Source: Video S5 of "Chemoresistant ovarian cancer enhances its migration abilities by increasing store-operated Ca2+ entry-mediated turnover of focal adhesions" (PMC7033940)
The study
The authors compare the human ovarian carcinoma line IGROV1 with drug-resistant sublines derived from it. They examine focal adhesions (the protein assemblies that link the actin cytoskeleton to the extracellular matrix), cell migration, and store-operated calcium entry (SOCE, the calcium influx that follows emptying of the endoplasmic reticulum store).

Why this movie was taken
It is the drug-treated member of a pair; Video S4 shows the same subline, with no drug mentioned in its caption. IGROV1-CP cells (cisplatin-resistant) were treated with 10 µM YM-58483, a SOCE inhibitor, for 30 min before imaging. The single greyscale panel shows EGFP-tagged vinculin, a focal adhesion protein, by TIRF microscopy, which sees only about the 200 nm nearest the coverslip. The caption says vinculin, but the legend of the related figure says EGFP-paxillin. Frames are 30 s apart for about 1 h; the printed clock runs from 00:00 to 59:30 (min:s). Scale bar 20 µm.

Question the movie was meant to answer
How do focal adhesions in these cells behave over an hour after treatment with the SOCE inhibitor?

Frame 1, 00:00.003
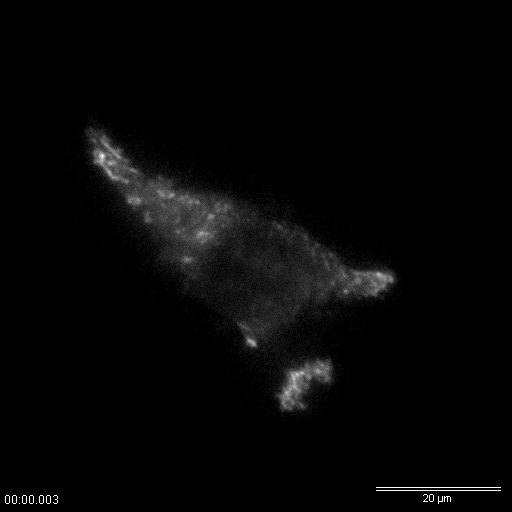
This IGROV1-CP carcinoma cell holds the coverslip through integrin-based focal adhesions, where talin links integrins to actin. Vinculin, the tagged protein according to the caption (the related figure legend says paxillin), joins these assemblies as they form. A crawling cell builds adhesions beneath advancing edges, strengthens some under actomyosin pull and dismantles others so that its body and rear can move. In other cells, SOCE, in which STIM1 senses the emptied store and opens Orai channels, can feed calcium to calpain, focal adhesion kinases and myosin activation, all of which affect this turnover. The movie tests how adhesions behave with that entry inhibited; the drug has already acted for 30 min, so this is not an untreated baseline.

The cell is now anchored mainly at its ends. The longer arm carries streaks along its axis, as expected of adhesions under tension, with smaller patches behind them; the opposite, shorter arm is also rich in reporter, and a compact adhesion grips one flank. The dim middle has few adhesions, probably where the nucleus-bearing body sits or arches above the TIRF layer. A separate curved patch nearby could be a neighbour's footprint or a lamella of this cell joined above that layer. One frame cannot reveal turnover or direction of travel.

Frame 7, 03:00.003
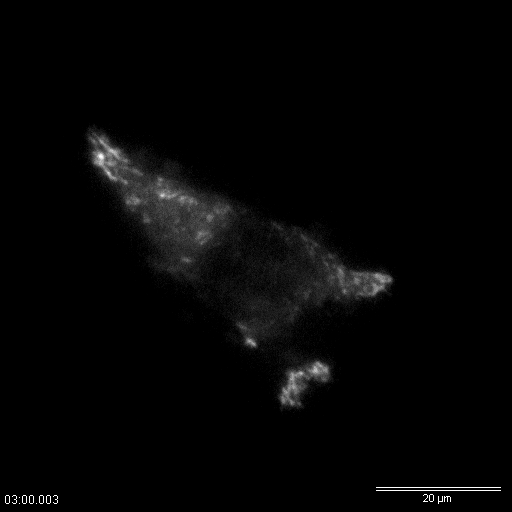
The cell remodels individual adhesions while keeping its overall grip: over three minutes both arms and the flank anchor hold their places. In the longer arm, the row of patches along one margin gains reporter and sharpens, whereas the patches nearer the cell body fade. Because neighbours change in opposite directions, bleaching or focus drift alone is a poor explanation; more likely, marginal adhesions are recruiting protein, perhaps under greater actomyosin pull, as inner ones lose it. The streaks near the tip persist without sliding, so their link to the matrix is probably firm.

The membrane is livelier than the adhesions. Faint, blurred lobes come and go beyond both sides of the longer arm within a minute or so, containing no distinct adhesions. They are probably ruffles or blebs hovering above the glass that fail to attach. The separate patch draws in slightly at its lower end. Without the untreated cell, none of this can be credited to SOCE inhibition.

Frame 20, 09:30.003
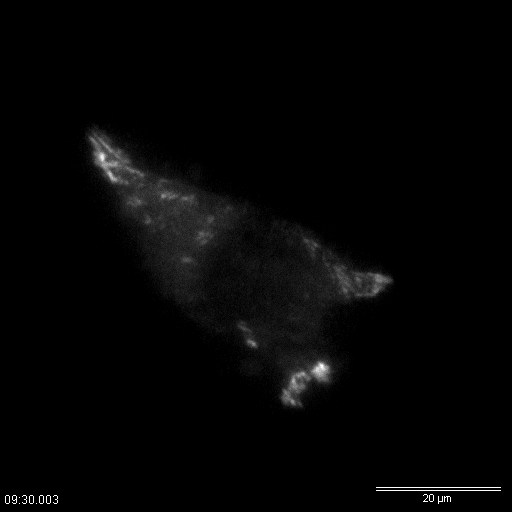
The cell is strengthening its anchorage, gathering reporter into a few adhesions near its ends. At the tip of the longer arm, the streaks become more continuous and gain about a fifth in signal while staying aligned with the arm, consistent with sustained actomyosin pull on a firm matrix link. At the base of the shorter arm, fine spots along the body margin give way to a bundle of thicker streaks by about 08:00, so small contacts there have probably merged, or been replaced by adhesions aligned under tension. Patches behind the longer arm's tip hold position and most of their protein; they look dimmer mainly because the display scales each frame to its brightest point. The marginal row stops gaining reporter, so its earlier rise was brief.

The thin footprint meanwhile spreads along the flank and toward the separate patch without forming obvious new adhesions. That makes a connected lamella more plausible, but a neighbour is not excluded. From about 07:30 the patch's upper end gains more than half its signal and becomes a compact mass; either reporter is being recruited there or membrane is bunching closer to the glass. Both arms remain anchored, so the cell remodels without net travel.

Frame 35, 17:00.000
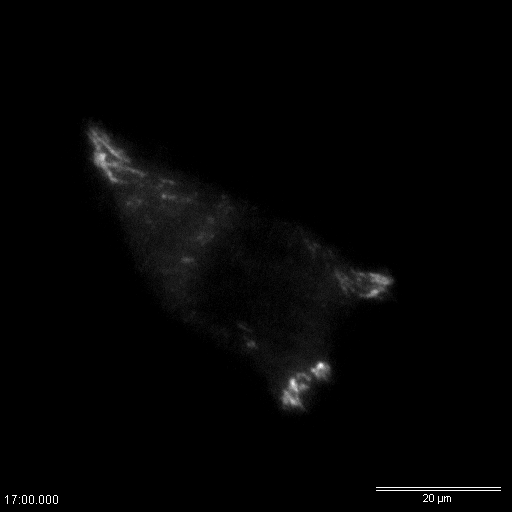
The cell is shifting its grip toward its corners, gaining reporter there while weaker sites wane. From about 13:00 the outer part of the shorter arm gains about half again in signal along its margins, as the streaks at its base and along the adjoining body edge fade. The longer arm's streaks also strengthen to about 16:00, and their outer ends reach roughly 1 µm farther before partly drawing back. The flank anchor loses about a third of its signal without sliding, and the patches behind the longer arm lose about a fifth. An isolated contact beneath the body keeps nearly all of its own, so bleaching is a poor explanation; more likely, inner sites are disassembling in place while corner adhesions recruit protein under pull.

The curved patch now looks like a third anchored corner of this cell rather than a neighbour: a thin footprint, which spreads by roughly a tenth over these minutes, runs into it from the flank, and a concave edge spans from it to the shorter arm, as expected of a margin under tension between fixed points. Its upper mass tightens, its middle opens into a hooked arc of adhesion, and its lower part strengthens.

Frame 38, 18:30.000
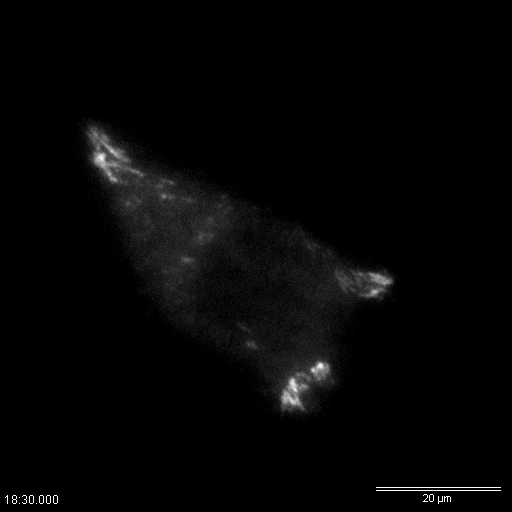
The cell holds a nearly fixed set of adhesions at its three corners over these 90 seconds. The streaks in both arms and the clusters at the third corner keep their positions and shapes, and the lowest adhesions of that corner gain slightly. The two small flank adhesions persist with no clear further dimming, so their earlier loss of protein has slowed or paused. Only the faint spots along the margin leading into the shorter arm fade a little more. Such stability fits firm matrix links under balanced pull, with any exchange of reporter molecules hidden from view because gain matches loss.

The diffuse signal under the body appears to rise from about 18:00, but mostly because the brightest adhesion dims and the display rescales to it, so this is weak evidence for membrane settling. A faint haze just outside the third corner may be a thin lamella or ruffle reaching past the anchored edge, still without adhesions of its own.

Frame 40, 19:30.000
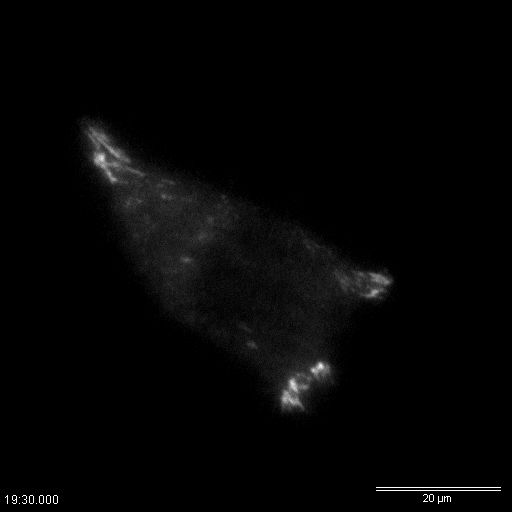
The cell keeps its three-cornered grip for another minute while the tip of its longer arm edges outward. The main streaks of that arm and the clusters at the third corner hold position, and both small flank adhesions remain, so the main matrix links are persisting. The outer streak of the longer arm gains reporter, and a faint fringe now reaches about 1 µm past its earlier edge. This could be a ruffle or small protrusion, with the streak recruiting protein just behind it; the fringe has no adhesions of its own yet.

The outer part of the shorter arm loses a little of the signal it gained earlier, while the streaks at its base and the patches behind the longer arm's tip keep theirs. The diffuse signal under the body slips back only because the display rescales, so it marks no change in the cell, and the haze outside the third corner thins.

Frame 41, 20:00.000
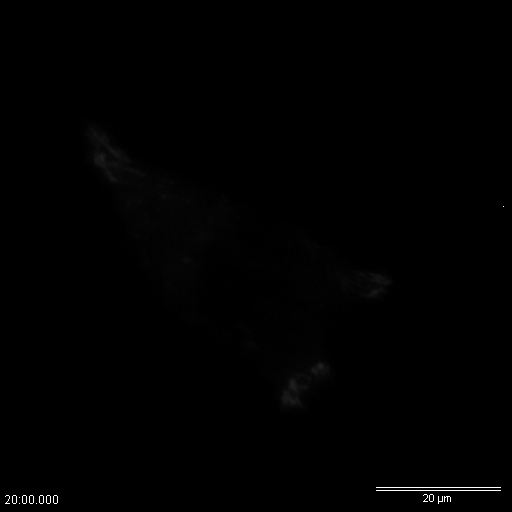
The cell keeps its three-cornered grip over these 30 seconds; its adhesions have not come apart, although reporter signal seems to collapse everywhere at once. Once the dim frame is brightened, the tip streaks of the longer arm, the ringed clusters at the third corner, the short streaks in the shorter arm and even the two weak flank adhesions lie where they were. The adhesions in all three corners drop by the same factor, about sevenfold. Real disassembly would probably strike adhesions unevenly and take minutes, so the drop is an imaging effect: the display scales each frame to its brightest point, here a lone bright spot that appears outside the cell.

The integrin–actin links therefore appear to be holding, and this drop says nothing about SOCE inhibition. Opposite changes in neighbouring adhesions, which display scaling cannot produce, remain the sound evidence of turnover in this cell.

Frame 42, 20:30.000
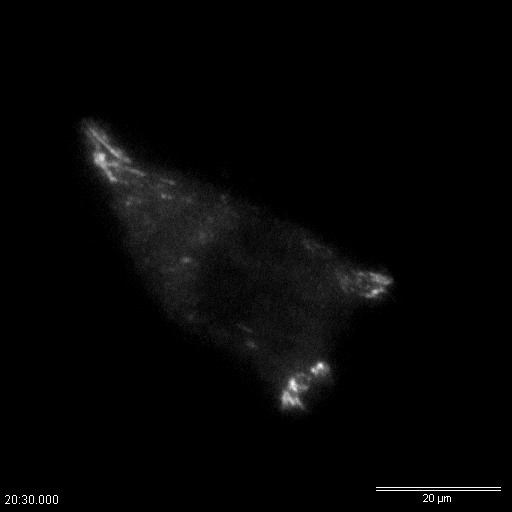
The cell still has the same three-cornered grip, and the return of reporter signal within 30 seconds shows that its adhesions never came apart at 20:00. The streaks at the longer arm's tip, the ringed cluster and its neighbours at the third corner, the shorter arm's streaks and both weak flank adhesions reappear in the same places, with much the same shapes and relative strengths. A cell rebuilding lost adhesions would be unlikely to restore this exact pattern so quickly. The lone bright pixel has also gone, which supports the earlier reading of a display-scaling drop.

A short streak near the margin behind the longer arm's tip is a little more distinct than at 20:00. It may be gaining protein, but a faint contact was already there and one interval cannot separate recruitment from noise. Integrin–actin links at the corners therefore probably remain firm, with no visible net turnover over this interval.

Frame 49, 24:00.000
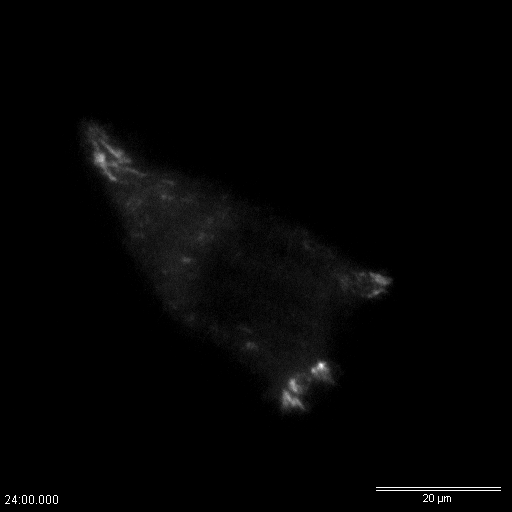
The cell is redistributing reporter within its third corner while keeping all three anchors. From about 21:30 the upper cluster there gains signal and extends outward, away from the cell body, and by 24:00 it carries a short fan-like tail, with a faint fringe beyond it. Over the same minutes the neighbouring ring opens as its outer arc loses about a fifth of its signal, while the lowest streaks keep their places. Opposite changes so close together point to real turnover: the cluster is probably recruiting protein under a slightly advancing edge as part of the ring disassembles, though membrane settling closer to the glass could contribute.

Elsewhere some adhesions weaken in place. The longer arm's outermost streak loses its continuous end while its inner segment remains, and the shorter arm loses signal at both base and tip, beyond what display scaling explains. The two flank adhesions look dimmer only because the display rescales: both keep their protein, and the lower one gains a little by 24:00.

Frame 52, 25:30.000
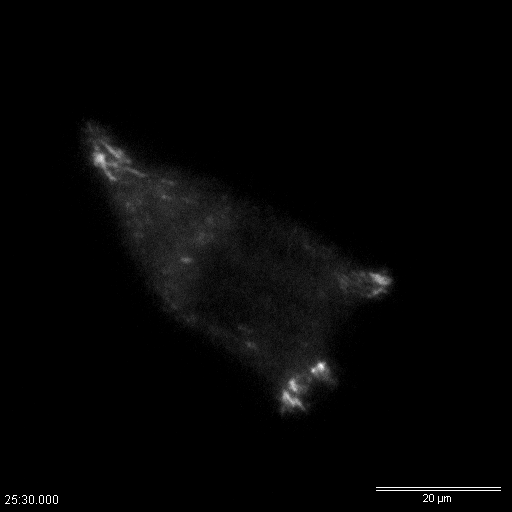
The cell keeps all three anchors and mainly reshapes adhesions within them. At the third corner, the fan behind the upper cluster thins into a narrower tail as the cluster loses about a tenth of its signal, and the lowest streaks resolve into a more slender diagonal, without the corner moving outward. The recruitment seen up to 24:00 has therefore not continued as clear advance; protein is probably leaving the weaker parts while the cores stay linked to actin. At the shorter arm, the outermost streak becomes more solid and gains signal, which suggests recruitment under pull.

The body and the cell's outline look brighter mainly because the brightest cluster dims and the display rescales, so this is not evidence of membrane settling. The lower flank adhesion gives back the small gain it made by 24:00 and stays in place, a fluctuation rather than steady loss. The longer arm's streaks and a small isolated contact beneath the body hold position, so firm links and slow local turnover coexist.

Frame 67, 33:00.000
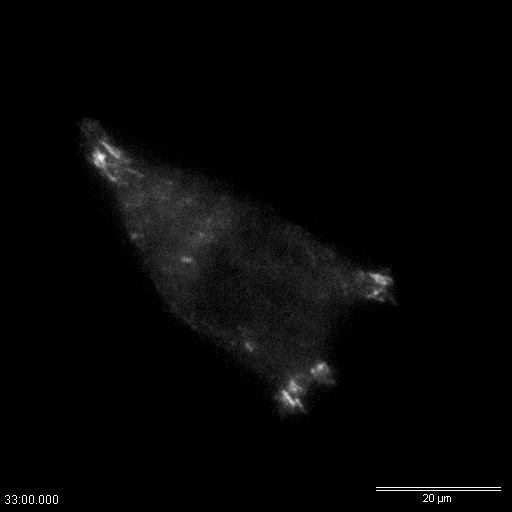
The cell keeps its three anchors in place but draws down the reporter they hold. At the third corner, the upper cluster remains a pair of joined spots while losing more than a third of its signal, and the middle cluster loses about a quarter. The lowest adhesions lose less and resolve into two slender parallel streaks, as expected if actomyosin pull continues there while the upper sites lose protein in place.

The shorter arm remodels in the same way: adhesion signal fades at its base, its lower streaks become more distinct, and from about 29:00 a small spur reaches outward from its lower edge, probably a minor protrusion. In the longer arm, the inner streak and the patches behind it fade while the main streaks keep their places with some loss. The isolated contact under the body keeps its signal throughout, so bleaching is a poor explanation for these losses.

Along the flank, the lower adhesion gains to about 30:30 and becomes compact, then returns to its former level as the upper one beside it fades, perhaps through transfer or replacement of protein between them. A small contact on the same margin, nearer the longer arm, sharpens by 33:00, perhaps through fresh recruitment. The cell still makes no net advance.

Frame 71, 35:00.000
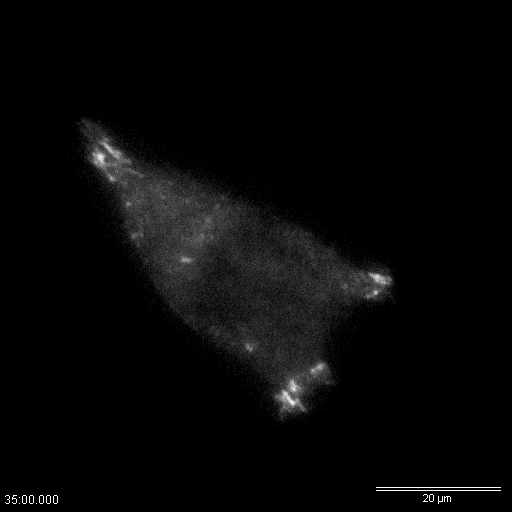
The cell keeps its three anchors while their adhesions go on losing reporter. At the third corner, the two spots of the upper cluster lie closer together by 35:00 and look almost like one oblique bar, but the cluster has lost about a sixth of its signal over these two minutes. The loss of protein seen there earlier therefore continues without running on to disassembly, and a core remains. The parallel streaks below it hold their positions and most of their signal.

In the longer arm, the main streak loses about a fifth of its signal in place. At the shorter arm, the small spur fades and the lower streaks shorten toward a compact spot. A small spot emerges by 34:30 on the margin behind the longer arm's tip, near the contact that sharpened earlier; it may be a nascent adhesion, still too brief to call stable. The isolated contact under the body and the lower flank adhesion persist without sliding. The gradual brightening of the whole body is display scaling rather than spreading: it follows the dimming of the brightest adhesions, and the outline barely moves.

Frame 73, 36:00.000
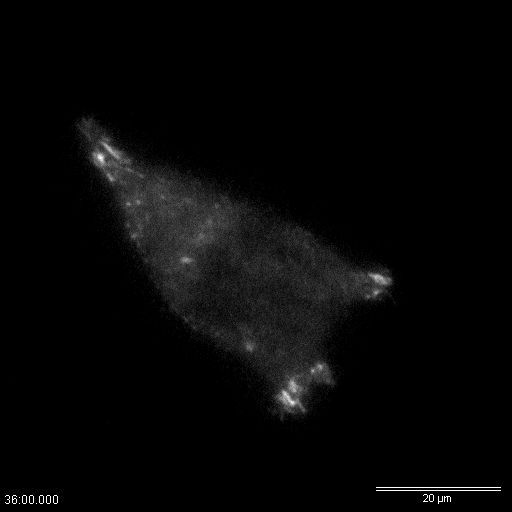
The cell keeps its three anchors while the finer contacts within them go on exchanging protein. At the third corner, the two spots of the upper cluster are again distinct within 30 seconds and stay that way at 36:00, so their near-fusion at 35:00 was a brief fluctuation. A faint triangular lamella beside them becomes clearer; this cluster is probably a pair of small contacts under a restless edge. The parallel streaks below hold their place and direction, as expected of adhesions aligned under pull.

In the shorter arm, a weak spot at the base fades and the lower contacts become smaller and dimmer, while the upper streak persists, continuing the selective loss of weaker sites. Small spots still dot the margin behind the longer arm's tip, and one slightly inside it is clearer by 36:00, a possible nascent adhesion. The lower flank adhesion softens without sliding, too slightly to call disassembly.

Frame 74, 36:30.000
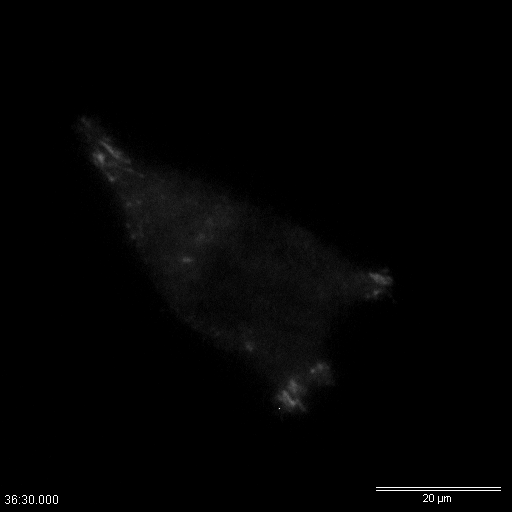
The cell keeps its three-cornered grip over these 30 seconds. Reporter signal drops throughout the footprint at once, but no adhesion clearly comes apart. The longer arm's streaks, the split upper cluster and parallel streaks at the third corner, the shorter arm's upper streak, the isolated contact under the body and the lower flank adhesion all stay in place with similar relative strengths. As at 20:00, a lone bright pixel appears, this time at the edge of the third corner, so display rescaling is the likely cause. This second coincidence strengthens that reading over synchronous disassembly or the whole cell lifting off.

The pair of small spots behind the longer arm's tip, including the possible nascent adhesion, is still faintly detectable. It has therefore lasted another interval, but at this dimness recruitment or loss of protein cannot be judged. The integrin–actin links probably remain firm, and the drop is no evidence of an effect of SOCE inhibition.

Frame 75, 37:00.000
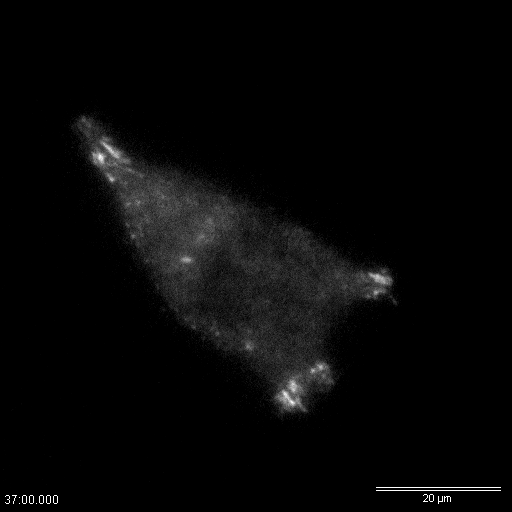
The cell has kept its three-cornered grip throughout, and reporter signal returns across the whole footprint within 30 seconds as the lone bright pixel disappears. The longer arm's streaks, the shorter arm's upper streak, the third corner's paired upper spots and parallel streaks, the isolated contact under the body and the lower flank adhesion all reappear in place with similar relative strengths. This supports display rescaling at 36:30; reassembly would be unlikely to restore the same pattern so quickly.

The pair of small spots behind the longer arm's tip is clear again, as is a contact farther along that margin, so these small adhesions are outlasting the briefest ones, though maturation is not shown. A fine spur extends from the shorter arm's lower edge, and a trace of it was already present at 36:30. It may be the earlier spur, which had faded by 35:00, filling again, or a new filopodium or retraction fibre at the same site.

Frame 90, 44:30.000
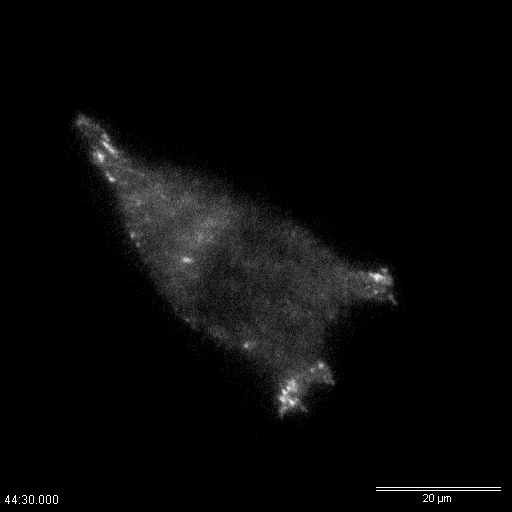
The cell is breaking up its once-continuous adhesion streaks while still holding all three corners. At the third corner, the parallel streaks lose their outline by about 41:00 and become a beaded cluster that has shed about a fifth of its signal. The thin edge beside them draws in and the notch between the two clusters deepens, leaving pointed projections where adhesions remain. Probably membrane is retracting between surviving attachments as actomyosin pulls on them.

The shorter arm also loses its lower streaks to small spots, and its upper streak shortens; the spur recurs and is thicker by 44:30, so it is more than a momentary protrusion. In the longer arm, the main streak thins, fragments and loses about a quarter of its signal, while from about 41:30 the extreme tip brightens. These opposite changes suggest recruitment or closer membrane contact at the tip, since display scaling would brighten both. The isolated contact under the body keeps both its place and its signal, and the flank adhesion persists, so the losses are local and the remodelling still produces no net travel.

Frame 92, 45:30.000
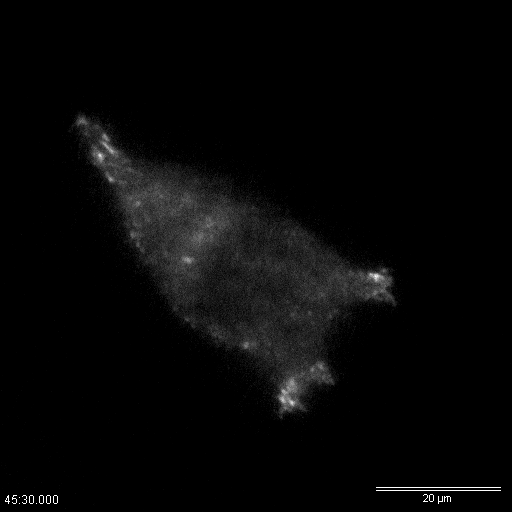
The cell holds its three corners over this minute with little net exchange of protein. At the third corner, one of the spots in the cluster nearer the shorter arm loses some contrast, while the beads of the outer cluster and the pointed projections keep their outlines. At most a weak site is losing protein there, without the edge letting go.

At the shorter arm, the spur stays in place as its base fills in, linking it more continuously to the arm; its lasting beyond a brief protrusion fits a filopodium or retraction fibre with membrane around its root. The upper streak persists and has a slightly brighter core, which rescales the display. The isolated contact beneath the body, the flank adhesion and the body itself look dimmer for that reason alone and keep their protein. The longer arm's fine streaks remain sharp, so there is no loss of focus and the links there are probably firm.

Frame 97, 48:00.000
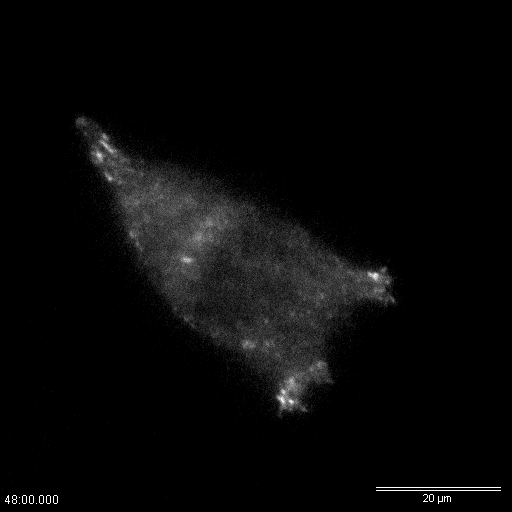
The cell is adding small contacts beside its flank anchor while keeping all three corners fixed. A spot appears just inward of the flank adhesion at about 46:30 and persists through 48:00, with weaker spots near it, while the original adhesion broadens in place. These are probably nascent adhesions recruiting reporter where the body meets the third corner, although membrane settling closer to the glass could reveal contacts that already existed. None has elongated, so maturation under pull is not shown.

The isolated contact beneath the body stays compact and steady. The longer arm's extreme tip loses about a third of its signal, so the recruitment suggested there at 44:30 was short-lived, and its inner streaks keep their places while dimming slightly. In the shorter arm, the upper streak persists, but the filled-in spur breaks into small spots, perhaps as membrane between attachments draws back. Gain and loss therefore continue locally without net travel.

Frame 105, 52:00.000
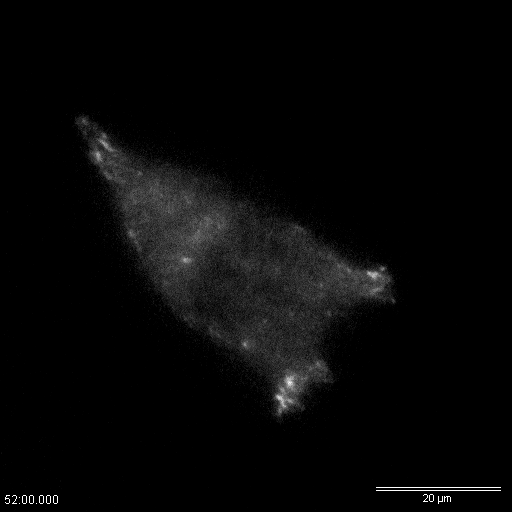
The cell is pruning its newest contacts while keeping its three corners anchored. The spot that arose just inward of the flank adhesion fades by about 49:30, and its weaker companions go too, leaving the original flank adhesion as a single compact spot. Those contacts lasted only a few minutes, so they were probably nascent adhesions that disassembled without maturing, although membrane lifting from the glass could also hide them.

The third corner gains in one place as it reorganises in another. In its outer cluster, a spot on the side facing the body brightens by about a quarter from about 50:00, probably by recruiting reporter, while the beads beyond it merge into short, branched streaks and a small side projection fades.

In the shorter arm, the upper streak persists and the lower spots link into a faint streak by 52:00. The longer arm's innermost marginal patch fades, and the streaks nearer its tip keep their places while losing about a tenth of their signal, so the corners stay anchored as their adhesions go on thinning.

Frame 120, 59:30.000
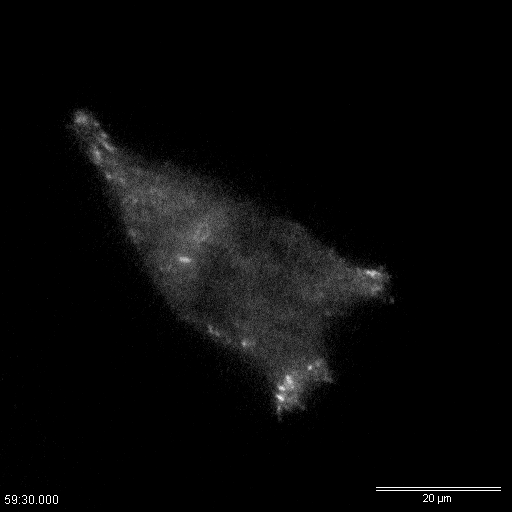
The cell ends the hour still gripping at its three corners, while the tip of its longer arm pushes outward. From about 54:00 that tip brightens steadily, roughly threefold by 59:00, and its edge advances by about 1 µm as the streaks behind it go on thinning. Gain at the tip and loss just behind it suggest a small protrusion recruiting reporter or settling closer to the glass, rather than a display effect. The shorter arm loses signal and its spur fades to a detached speck.

Along the flank, a short row of marginal contacts strengthens from about 56:00 beside the persistent flank adhesion. The isolated contact beneath the body looks longer in the last frame, but its length has fluctuated this much before, so maturation is not shown. At the third corner, the outer cluster's branched streaks break into a row of spots by 56:00, so their merging was temporary, and a sharp spot appears in the inner cluster by 59:30, too late to judge its lifetime.

Over the hour, fixed anchorage sites coexist with adhesions that first gain and then lose much of their protein. One treated cell cannot link that course to SOCE inhibition.

